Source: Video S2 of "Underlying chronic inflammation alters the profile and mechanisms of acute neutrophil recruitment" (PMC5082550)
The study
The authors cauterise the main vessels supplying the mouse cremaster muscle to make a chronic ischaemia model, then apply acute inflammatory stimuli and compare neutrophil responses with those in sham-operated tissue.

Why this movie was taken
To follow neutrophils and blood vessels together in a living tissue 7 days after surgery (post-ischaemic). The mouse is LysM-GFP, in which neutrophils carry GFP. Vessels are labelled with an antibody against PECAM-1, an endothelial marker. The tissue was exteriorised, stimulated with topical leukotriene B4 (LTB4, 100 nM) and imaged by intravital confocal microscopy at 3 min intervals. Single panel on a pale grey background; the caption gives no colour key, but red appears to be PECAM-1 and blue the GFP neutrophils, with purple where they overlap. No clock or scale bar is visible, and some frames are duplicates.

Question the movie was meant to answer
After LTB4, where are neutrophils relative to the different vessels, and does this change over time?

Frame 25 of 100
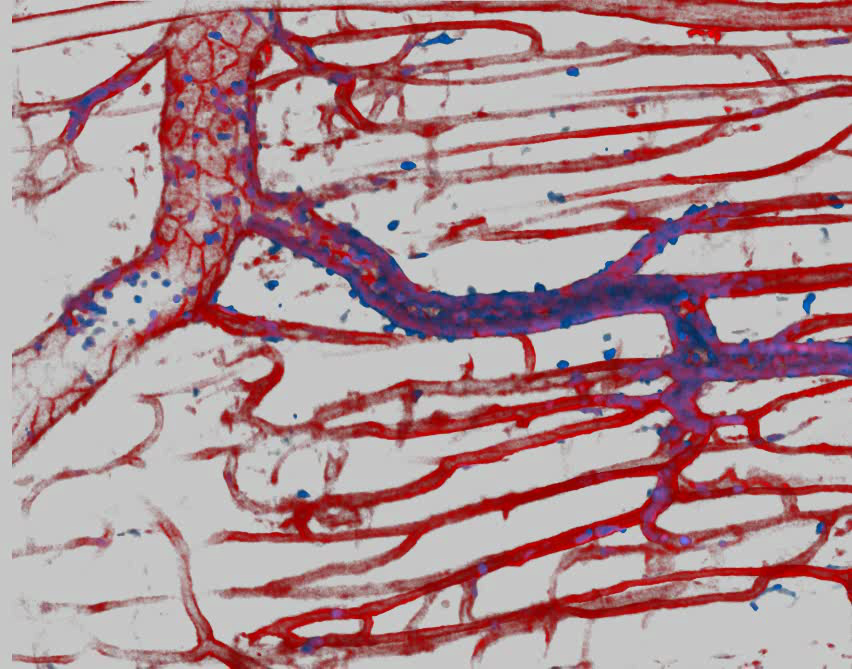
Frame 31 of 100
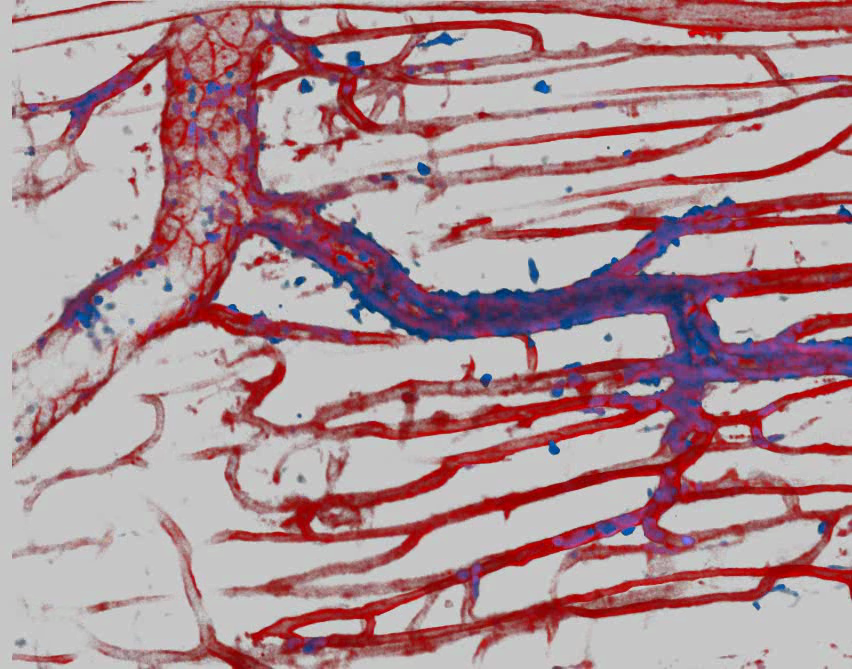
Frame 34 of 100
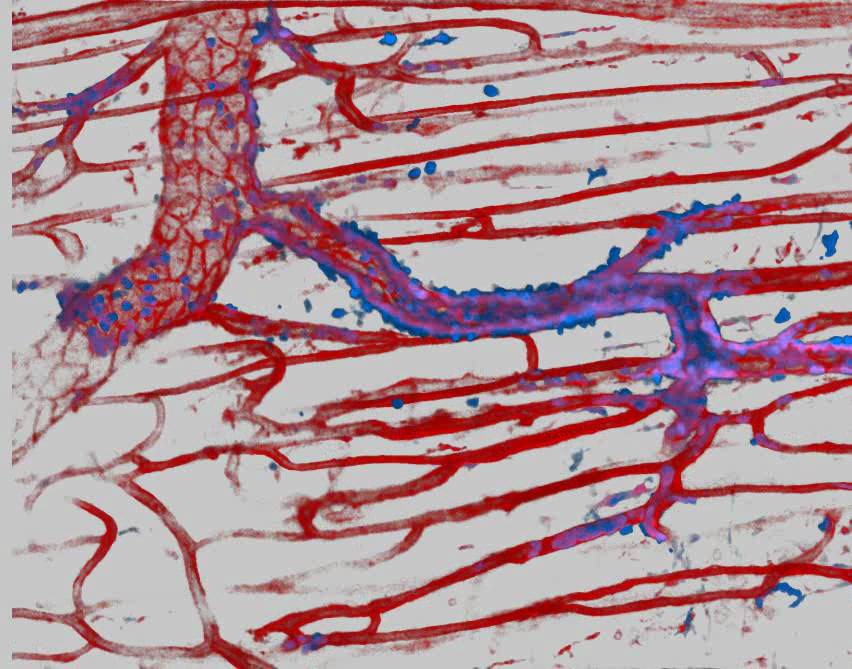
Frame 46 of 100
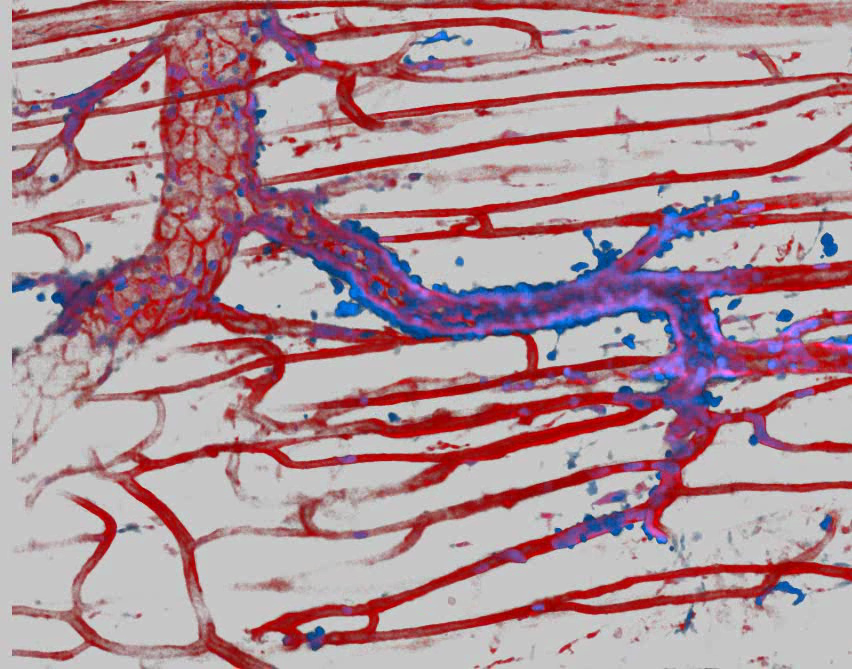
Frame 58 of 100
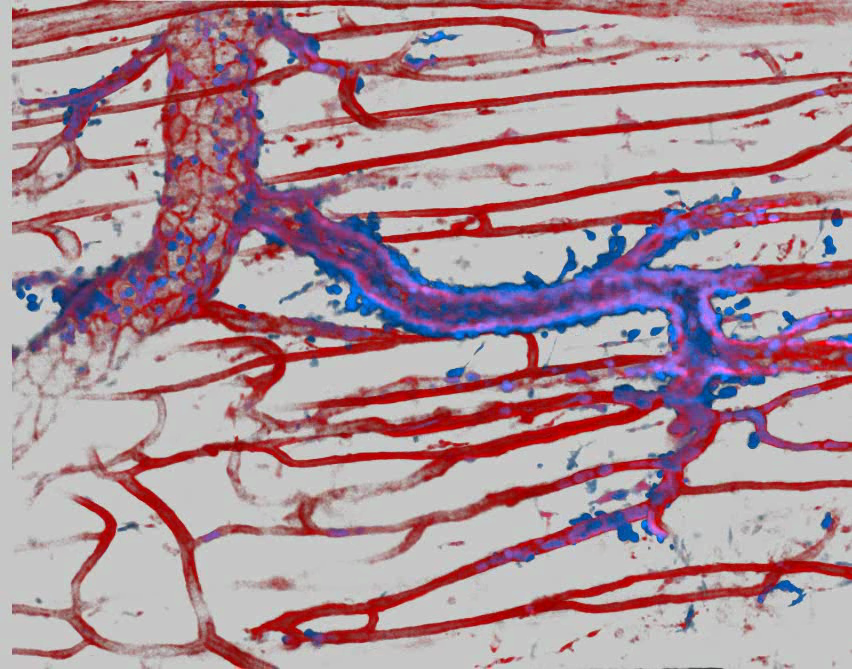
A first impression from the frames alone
One capillary-sized vessel with weak, patchy PECAM-1 loads with neutrophils and becomes beaded with them, while brightly labelled neighbours stay nearly empty. Seen: this vessel has a fainter and more broken PECAM-1 outline than the parallel capillaries beside it. It carries GFP cells in single file by about frames 31-34, then bead-like cells along and outside its outline (frames 42-72), with some still there at the end. Established: neutrophil adhesion and exit in muscle are mainly postcapillary venular, and capillary endothelium usually supports little of either. Inference: after ischaemia some capillaries may have taken on venule-like or immature identity, or may be remodelling vessels with reduced junctional PECAM-1 that permit exit. Alternatives: a genuinely small venule, a vessel partly out of the imaged depth (which would also dim PECAM-1), or passive plugging. It is the main exception to the otherwise continuous PECAM-1 outlines.

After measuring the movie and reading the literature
Neutrophils fill one pale small muscle vessel
A pale small vessel really does fill with neutrophils, starting where it joins an inflamed venule, but most filled vessels in the same field are brightly stained and the sham tissue shows the same filling, so weak PECAM-1 does not mark a special entry site.

First, what could not be tested: the identity of the pale vessel, its flow, and whether any cell leaves it. The file is a projection without markers, and another vessel crosses where cells lie outside it.

The filling is real in this one vessel. After drift correction its GFP-positive share rises from about 0.08 to 0.34 by frames 67-71. It starts where the vessel joins the venule and moves outward about 170 pixels. Most cells are purple and lie between the two walls, so they appear to be inside the vessel or on its wall.

The broken outline is mostly an imaging effect. Until frame 33 the vessel is a continuous two-walled tube about 8 um wide (scale estimated from Figure 2C). It turns patchy at frame 34, when 31% of red pixels vanish and 32% appear, against 10-17% lost at other steps. A spur and other loops vanish and a bright neighbour returns in the same step. The vessel was already paler than bright feeder E before this (0.48 against 0.84), for reasons not established; depth or uneven antibody access are possible.

The proposed link between weak PECAM-1 and loading goes the other way here. Of 91 vessel segments found automatically before the jump, 22 later carry more than 20% GFP: 0 of 6 in the palest class, 2 of 30 in the middle class, one of them the vessel in question, and 20 of 55 in the brightest. A bright feeder of similar width loads more, and cells gather outside it. In the sham movie 13 of 35 segments load, including narrow ones, so ischaemia is not needed.

Position fits best: loading falls with distance from the venule in both movies (rho -0.52 and -0.39). Width fits in this movie (rho 0.56) but not in sham (0.16, p 0.36), and two bright segments of about 4.6 um load well, so width alone is not the rule. Nearby neighbours that stay low show that position alone is not enough either. Segments are not independent and there is one animal per condition.

The nearest known result is the source paper. It reports low but non-zero adhesion below 10 um, and Figure S1G shows neutrophils in file along narrow branches off a venule. Adhesion near the capillary-to-venule transition is established. What remains is the time course of one vessel filling from its venule end, a modest detail. A z-stack with ACKR1 labelling and flow imaging would settle its identity.

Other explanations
1. Ischaemia-induced capillary with venule-like or immature identity and reduced PECAM-1 that permits exit: about 0.04. For: P is pale before loading; few cells lie beside it. Against: only 2 of 36 pale segments (<0.7) load against 20 of 55 bright ones; sham fills too; authors saw no overt PECAM-1 or VE-cadherin abnormality. Needed tests (markers, z-stack) cannot be run.
2. Passive plugging or low-flow trapping: about 0.15, may coexist. For: single file, long occupancy. Against: fills from the venule end and cells change position between time points. Flow not imaged.
3. Cells in another plane merely overlapping P: under 0.05 for most beads. For: a single projection. Against: beads follow P between its walls for about 170-200 px. Open for the pure-blue cells.
4. Loading itself removes PECAM-1: not supported; paleness precedes loading and the abrupt change is field-wide. A slow later fall in opacity of P's right part, 0.46 to 0.32, occurs while the field also drifts and is not resolved.

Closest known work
PMC5082550 (source, opened): nearest; same movie, adhesion mainly above 10 um, low but non-zero below, and S1G shows file-like neutrophils in narrow branches. Differs: averages only, the pale vessel is not described.
PMC6008471 (opened in passages): adhesion and extravasation maximal near the capillary to postcapillary transition; adhesion molecules not zero in capillaries. Same location rule; in vivo part is mouse brain.
PMC5438556 (opened in passages): ACKR1 and adhesive interactions restricted to postcapillary and small collecting venules. No ischaemia; P has no marker.
PMC7220926 (opened in passages): consecutive neutrophils moving through capillary branches in lymph node and liver. Other organs and question.
PMC11196655 (search listing only, not opened): diapedesis in cremaster and omentum.
Left as new: only the time course of one vessel filling outward from its venule end.

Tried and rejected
Weak PECAM-1 as predictor of loading: rejected, 0/6, 2/30 and 20/55 segments load with rising opacity. Breaks as biological gaps: rejected. My own earlier statement that about 5 um vessels stay mostly empty: kept only as a tendency in this movie (5 of 54 segments under 12 px load, against 17 of 37 wider ones, pre-jump mask) and not held in sham (12 of 33 under 12 px). The post-jump segmentation gives a weaker width trend (rho 0.38) and misses parts of loaded vessels. Hand-drawn strips for C and D and automatic widths for A, B, C, D, G in a check were off-centre or truncated and are not used; post-jump narrowing of P was dropped because A covers its lower wall. Following cells out of P: not possible at about 3 min sampling with A crossing. Colour control: empty vessel G reads 0.00-0.01 throughout.

